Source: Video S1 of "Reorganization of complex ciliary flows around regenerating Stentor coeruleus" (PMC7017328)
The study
Stentor is a large single cell with rows of short body cilia and a band of longer oral cilia, the membranellar band. The authors make cells shed this band with a 2–3 min shock in 10% sucrose, let them regenerate it in fresh medium, and study the flows and ciliary beating during regrowth.

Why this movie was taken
It is part of the flow measurements. Cells are stuck to a glass-bottom dish treated with poly-D-lysine, in an open droplet seeded with passive 1 µm polystyrene beads that trace the fluid. One panel, greyscale, one cell; no genetic label is described. The text cites the video when discussing cells about 5 h after the shock, but the exact time for this cell is not given, nor is the imaging mode. The printed clock runs from 0 to 960 ms over 30 frames (about 33 ms apart if evenly spaced). Scale bar 100 µm.

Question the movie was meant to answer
Does the fluid around a regenerating cell move, and if so where, in which direction and how fast?

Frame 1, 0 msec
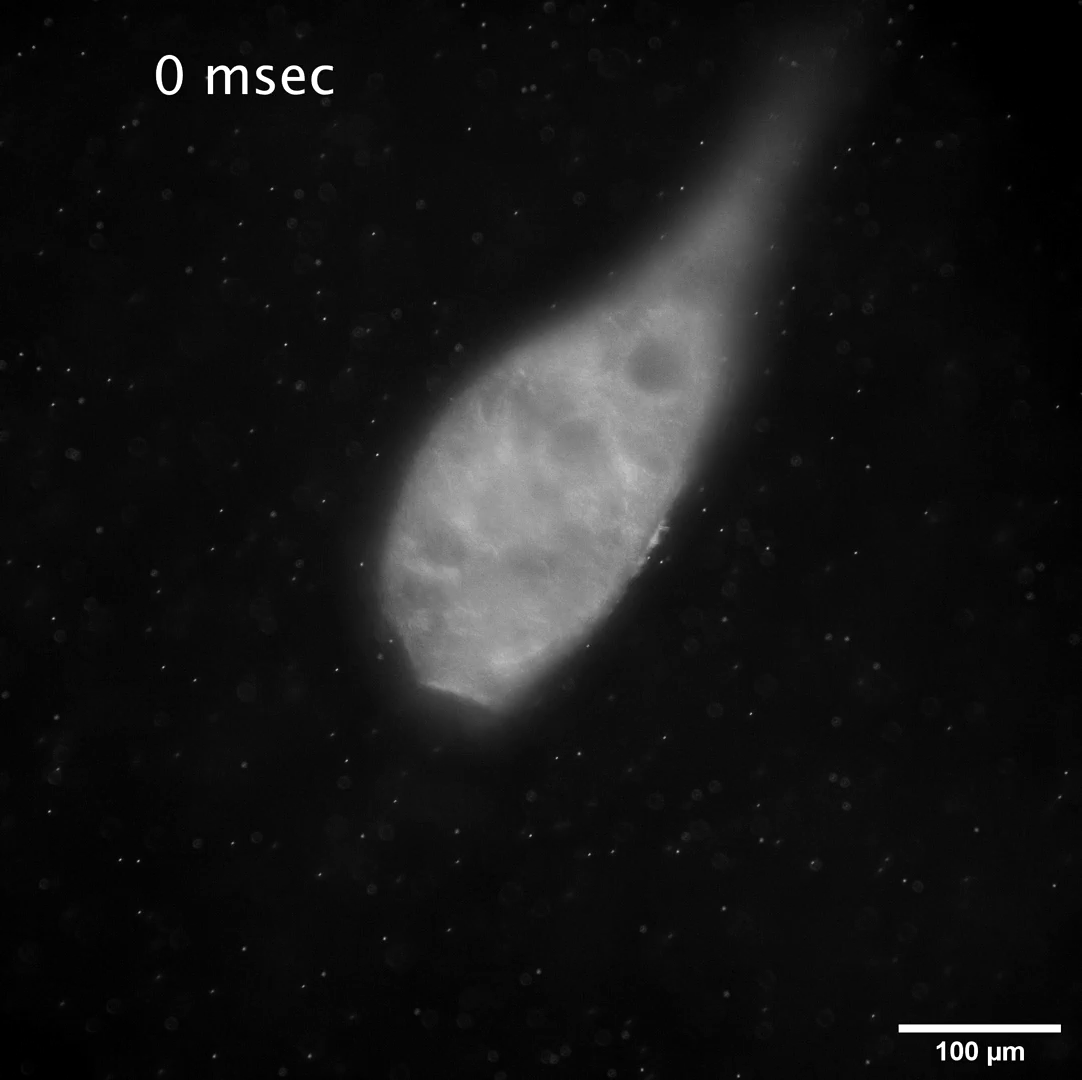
This is one *Stentor coeruleus* cell, its trumpet-shaped body lined by longitudinal rows of short cilia. In an intact cell, the membranellar band, plates of longer cilia around the broad anterior end, beats in metachronal waves that draw food toward the mouth. Sucrose shock sheds this band. In *Stentor* generally, its replacement assembles as an oral primordium on the side of the body, where new basal bodies grow cilia, and later migrates to the anterior end. The passive beads test whether cilia still under construction already drive fluid. At this scale viscosity dominates, so flow should persist only while something pushes it.

The cell is extended rather than contracted, roughly half a millimetre long in view, tapering to a posterior stalk that leaves the focal plane. Its blunt anterior end shows no obvious fringe of long cilia, consistent with a lost band. Midway along one flank, a small tuft of bright projections breaks the otherwise smooth edge; these are probably primordium cilia seen in profile, which fits the roughly 5 h stage, though body cilia or clinging debris remain possible. The rounded dark areas inside are probably vacuoles. Beads surround the cell, a few close to the tuft, but one frame cannot show whether they move.

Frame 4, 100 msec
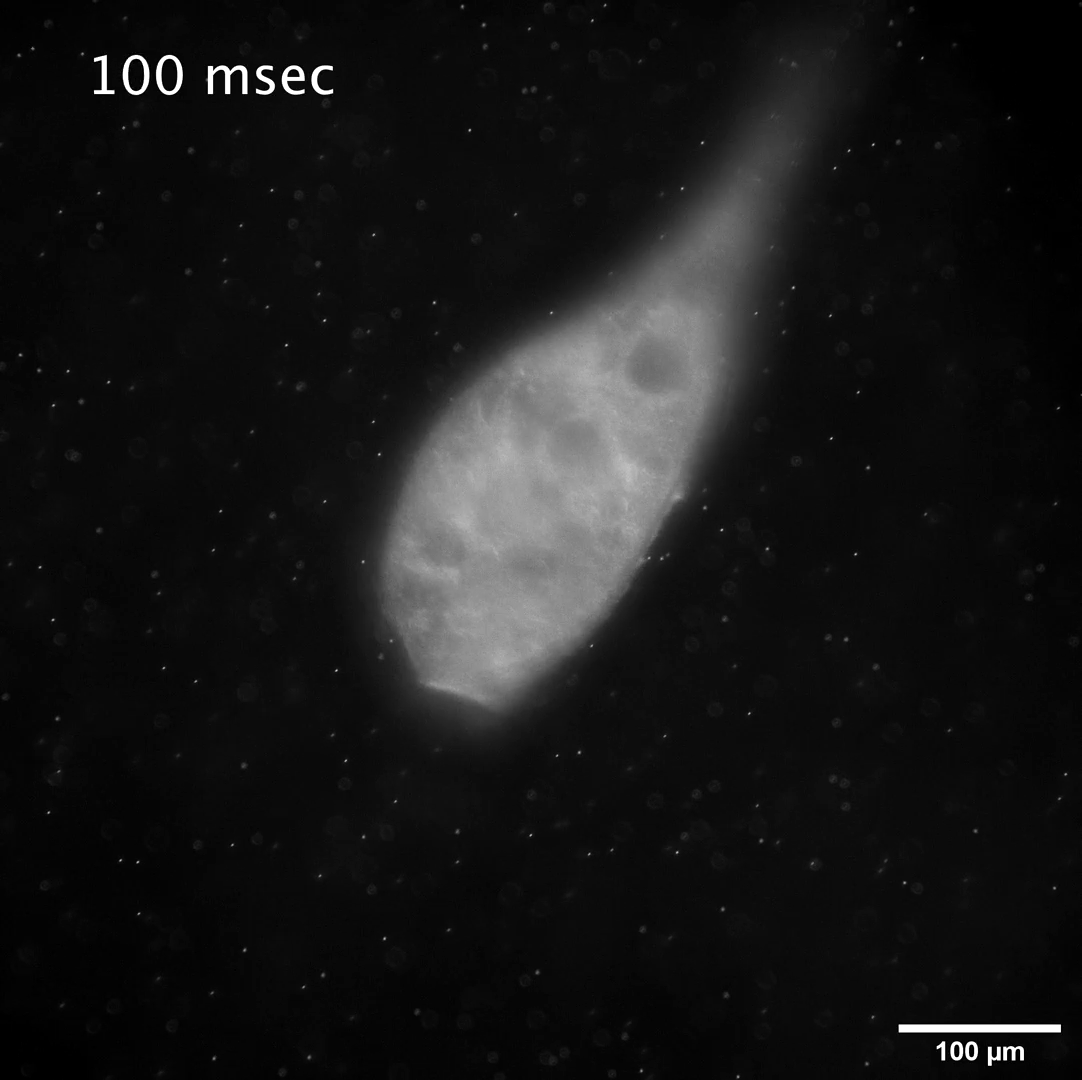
The regenerating cilia are already beating. The flank tuft fades within 100 ms while another group appears about 30 µm closer to the stalk; by 100 ms its brightest part has settled a few micrometres nearer the anterior end than where it first showed. The posterior patch begins to show before the first is fully gone, so this looks more like different cilia along a row reaching visible phases of their stroke than one object sliding, which makes clinging debris unlikely. Short metachronal waves would produce this, and in *Stentor* generally they first appear about 5 h into regeneration [PMC9371601], but sampling every 33 ms may be too slow, relative to the beat, to fix frequency or direction.

The cell also moves fluid. Several beads close to this flank shift about 2 µm (roughly 20 µm/s), mostly with a stalkward component and more than expected from Brownian motion, and a bead beside the opposite flank, where no tuft shows, moves about 1.5 µm stalkward too, so ordinary body cilia are probably pumping as well. Beads more than about 120 µm from the cell shift only about 0.6 µm, but nearly all in the opposite, anteriorward sense. This may be fluid returning to replace what the cell pushes stalkward, or a background drift of the droplet. The cell body and vacuoles hold still, so contraction is not driving this motion.

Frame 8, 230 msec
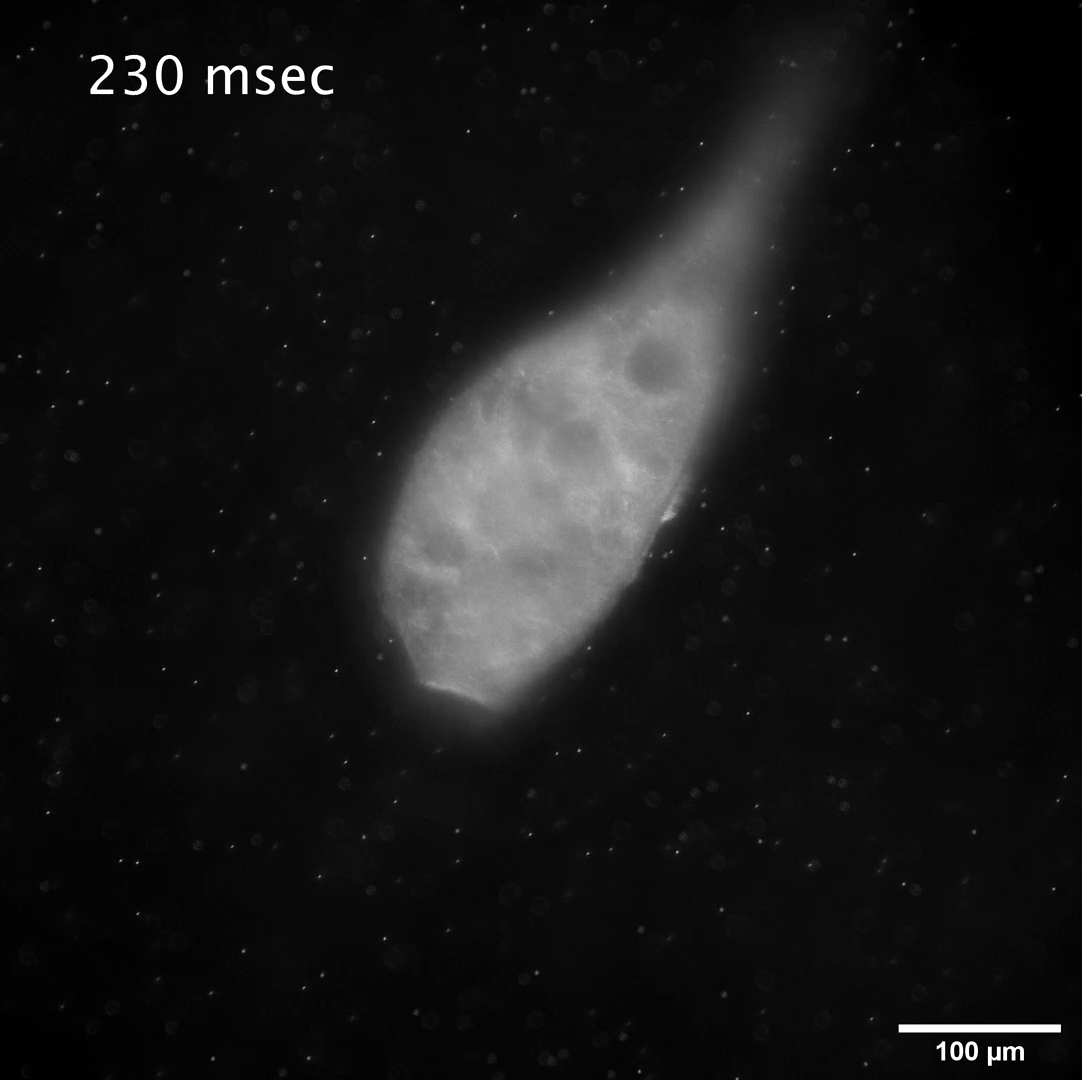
The cilia on the flank continue their coordinated beating. The group nearer the stalk strengthens to 160 ms, dims briefly at 200 ms, and by 230 ms its brightest part lies about 13 µm nearer the anterior end than at 100 ms. The earlier stalkward jump therefore looks more like a new group becoming visible than a wave running that way. The anteriorward travel, roughly 100 µm/s, could be a real wave or a stroboscopic illusion, which would need a beat close to the frame rate or a multiple of it. In high-speed recordings from the same study the cilia beat at only 7–8 Hz at 6.5 h and about 21 Hz at 8.5 h, so the illusion is possible but not required.

The near-surface flow persists. Three beads beside the flank, just anterior to the tuft, drift another 2–3 µm, again toward the stalk (about 15–25 µm/s), and the bead beside the opposite flank moves a similar distance stalkward. Distant beads keep their slow anteriorward drift, near 5 µm/s. One bead hugging the ciliated flank nearer the anterior end instead shifts about 2 µm anteriorly, so the flow is not uniform. Neighbouring body cilia may push fluid differently there, though one bead cannot establish that.

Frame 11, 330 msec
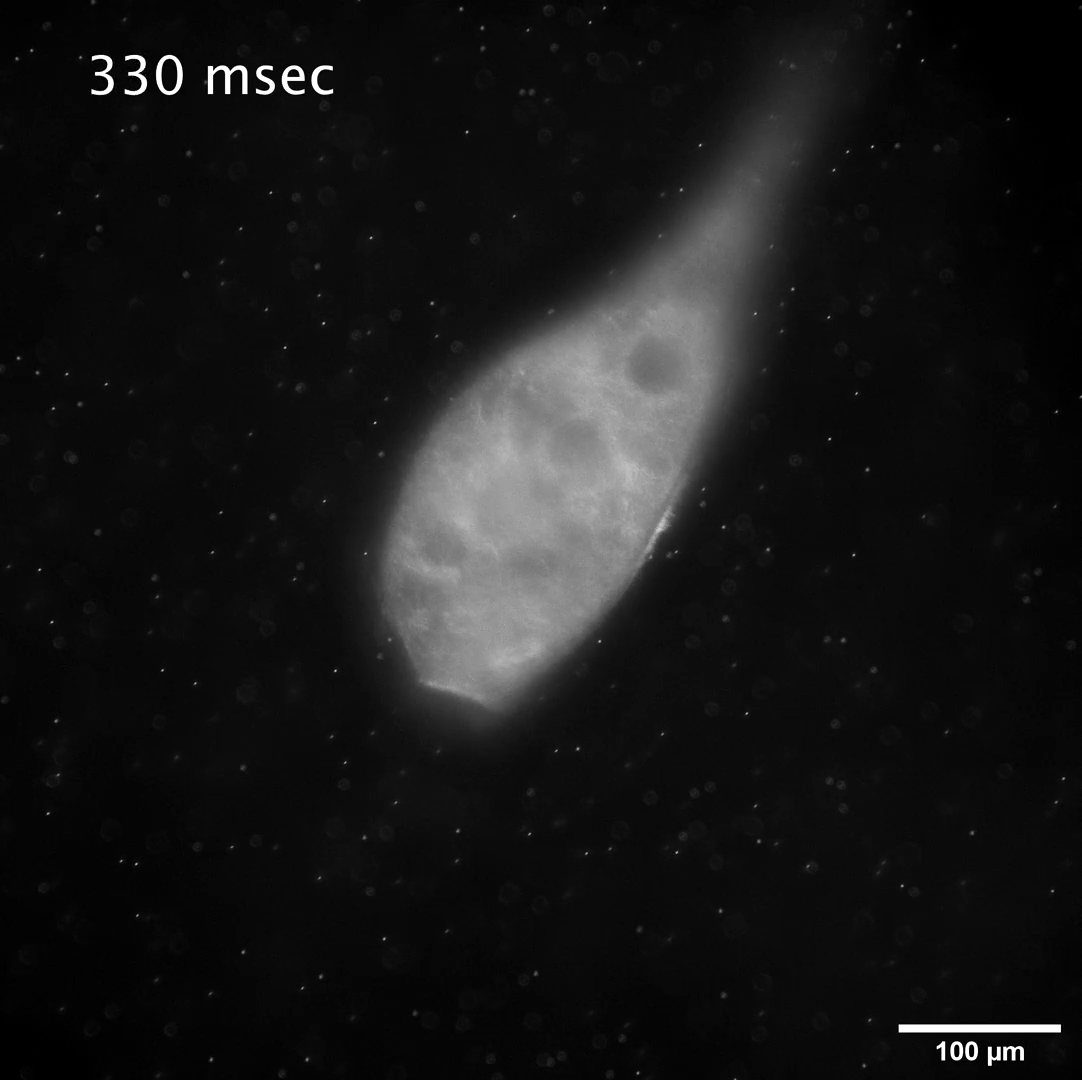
The regenerating cilia stay active along a longer stretch of flank. The compact group seen at 230 ms extends into a nearly continuous band about 30 µm long by 330 ms, with its new part on the anterior side. This continues the apparent anteriorward progression, as a metachronal wave would, but the possible stroboscopic illusion remains. The band now lies closer to the surface than the earlier projecting tuft, probably because many cilia are in a bent phase of their stroke.

Flow close to the flank is uneven in direction and speed. Two beads beside the band's anterior end move about 2.5–3 µm (25–30 µm/s), more outward from the cell than stalkward. The flank bead nearer the anterior end, which earlier drifted anteriorly, now travels nearly 8 µm stalkward and outward, almost 6 µm of it in the single step between 260 and 300 ms (about 175 µm/s). Beads a few tens of micrometres away make no such jump, so a body cilium probably struck this bead or swept fluid right beside it; its earlier drift was not a steady anteriorward current. Far from the cell, beads drift together anteriorly by about 1 µm, against the stalkward flow along the flank.

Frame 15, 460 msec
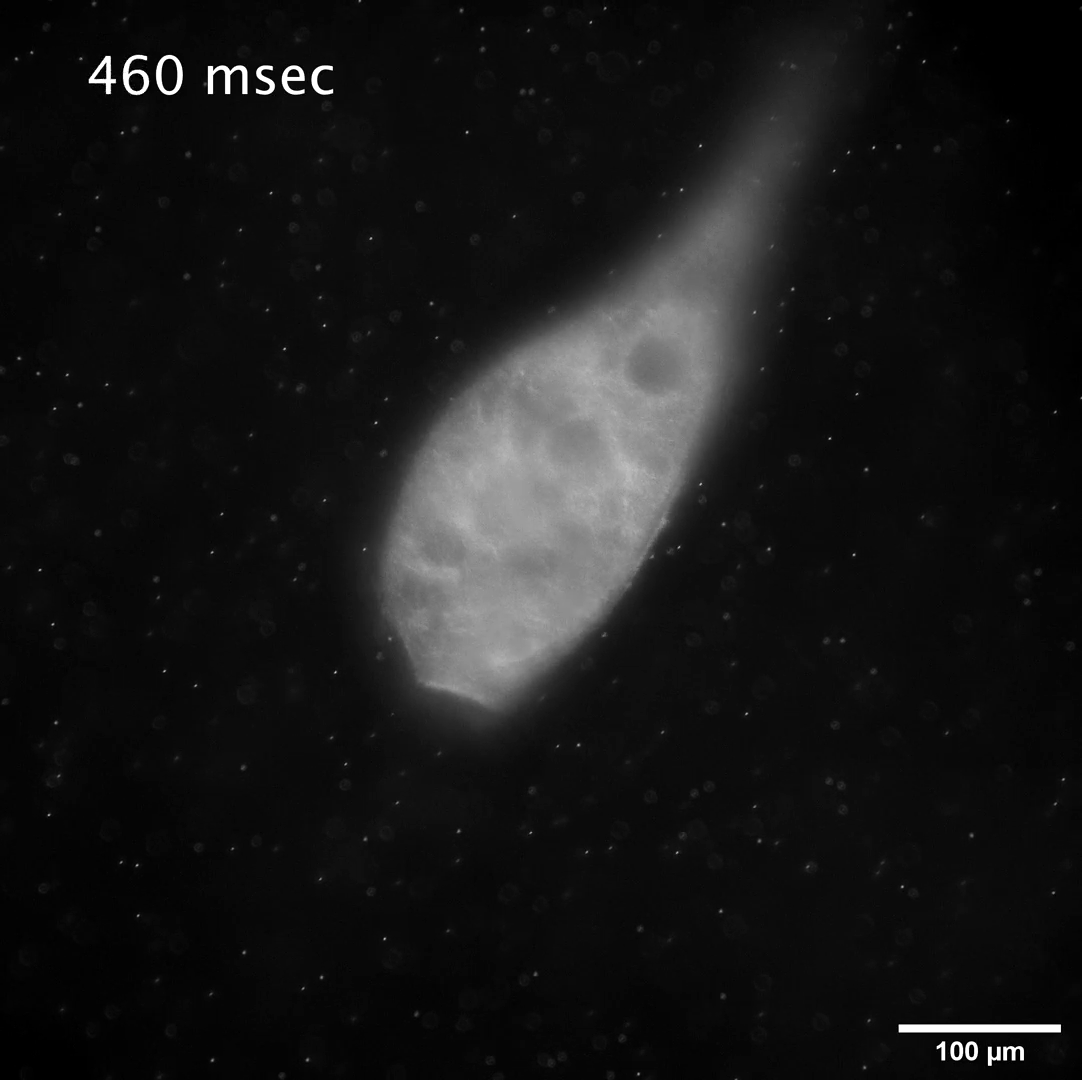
The regenerating cilia pass through another cycle of activity. The band's brightest part moves anteriorly by 360 ms, the band separates into two groups about 25 µm apart by 400 ms, and both fade until only a small spot and a faint, finely serrated edge remain at 460 ms. The repeated splitting and fading fits a metachronal wave, with the dim cilia probably bent out of view rather than stopped, though undersampling still prevents a reliable wave direction.

The near-surface flow is now more consistently stalkward. The two beads outside the band move 2–3 µm that way (15–25 µm/s), and the bead along the anterior flank moves about 5 µm (roughly 40 µm/s). A bead on the stalkward side of the band travels about 4 µm, partly inward toward the cell. Together with the outward motion seen earlier at the band's anterior end, this hints at local recirculation, but too few beads establish it. Bead motion remains small farther out.

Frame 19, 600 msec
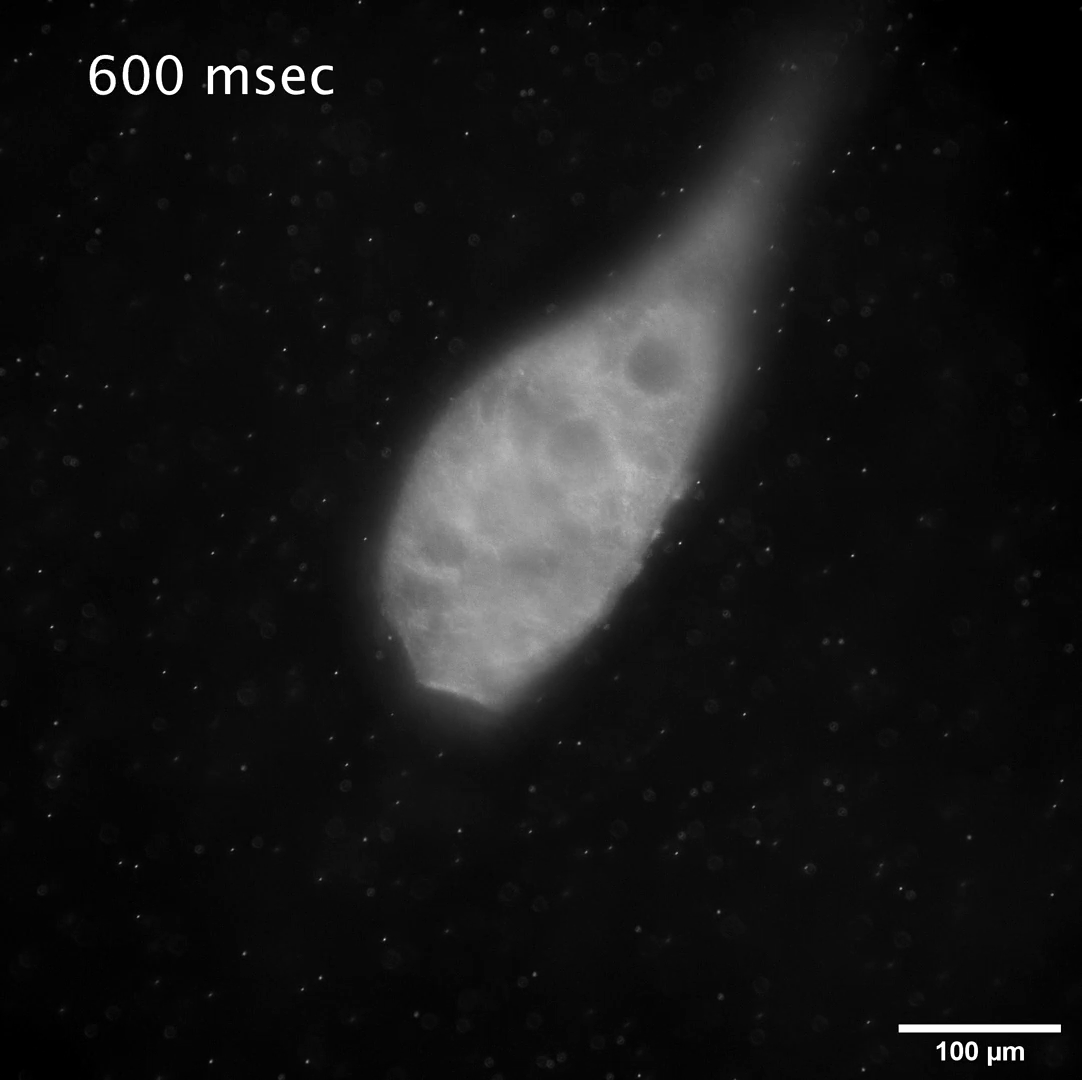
The regenerating cilia return to view after their faint phase, supporting the idea that they had bent out of profile rather than stopped. By 530 ms a group stands out farther stalkward than the spot left at 460 ms. By 560–600 ms three groups project from the flank, roughly 25 µm apart, giving it a scalloped edge over about 50 µm. The groups do not all appear to travel alike: the stalkward one shifts about 6 µm anteriorly between 530 and 600 ms, while the faint anterior one moves about 12 µm stalkward between 460 and 600 ms. That suits several short waves in a row that is still becoming coordinated, the state described for *Stentor* at about 5 h [PMC9371601], better than one wave sweeping the whole band, although aliasing could still reverse either direction.

The cell keeps driving a mainly stalkward near-surface flow. The bead just outside the band moves about 3 µm (20 µm/s), the anterior flank bead about 5 µm (35 µm/s), and the bead beside the opposite, tuftless flank about 6 µm (45 µm/s). Two beads beside the stalkward end drift 2–3 µm with an inward component, which fits fluid replacement there. Distant beads shift about 1 µm, nearly all anteriorly, as a return flow would, though one-way drift of the droplet could contribute.

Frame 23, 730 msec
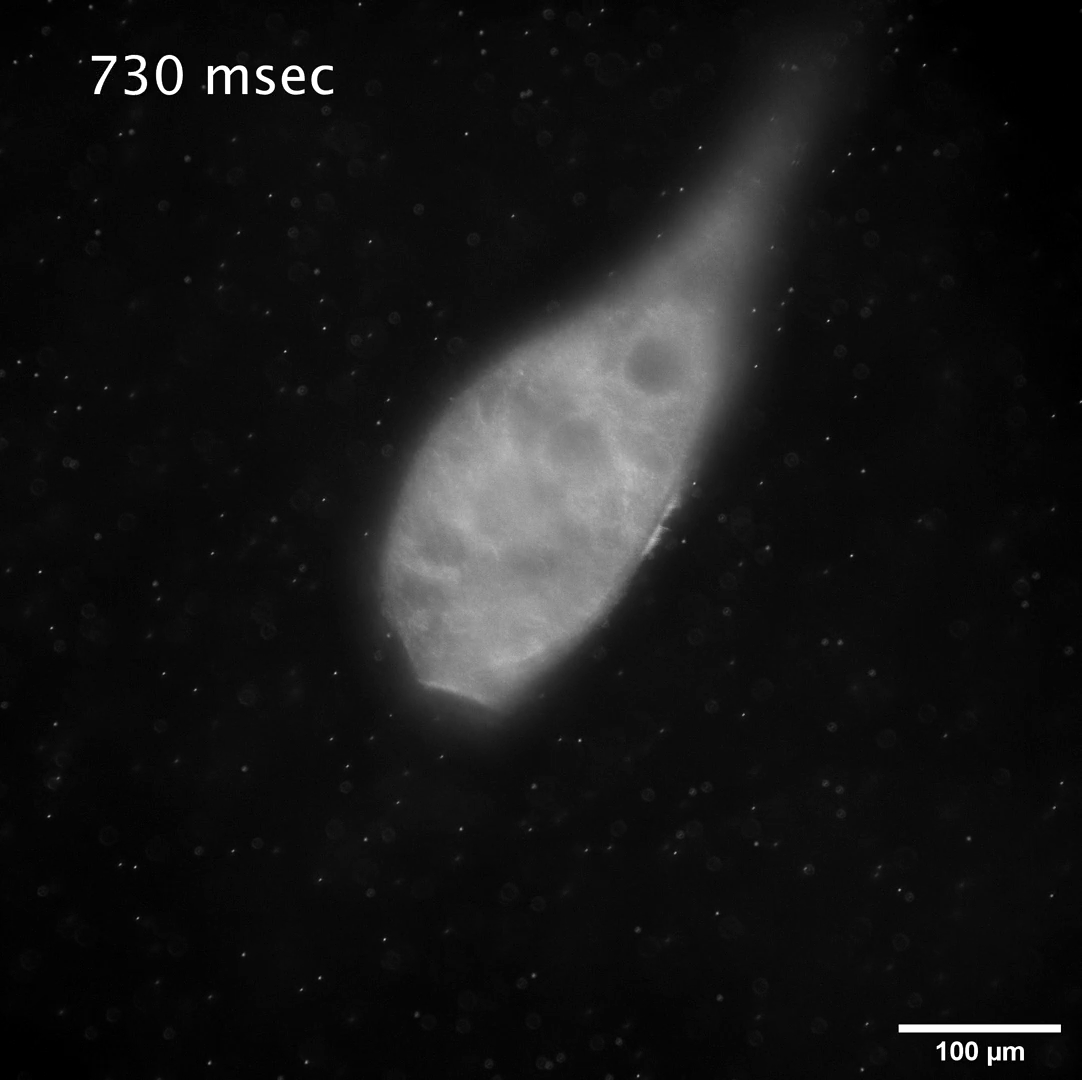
The regenerating cilia go through another coordinated cycle, with neighbouring groups reaching visible stroke phases at different times. The stalkward group is strongest around 630–660 ms. By 700 ms it has weakened while the next group, about 20 µm nearer the anterior end, brightens, and by 730 ms the two form a streaked band about 45 µm long lying almost flat against the surface. The scalloped edge anterior to them has smoothed, probably because those cilia have bent out of profile. The flattened band resembles the one at 330 ms, so the roughly 400 ms recurrence may be a slow beat or a faster one aliased by the sampling.

Beside the band, one bead moves about 2.5 µm stalkward and slightly outward (about 20 µm/s). Farther toward the anterior end, two beads near the flank drift 4–5 µm stalkward (30–40 µm/s). At the stalkward end, however, a bead moves about 3 µm inward and anteriorly, against that stream. Distant beads on both sides of the cell also keep moving anteriorly, by roughly 0.8 µm. Opposed streams near and far fit a recirculating flow, though no single bead traces a closed loop.

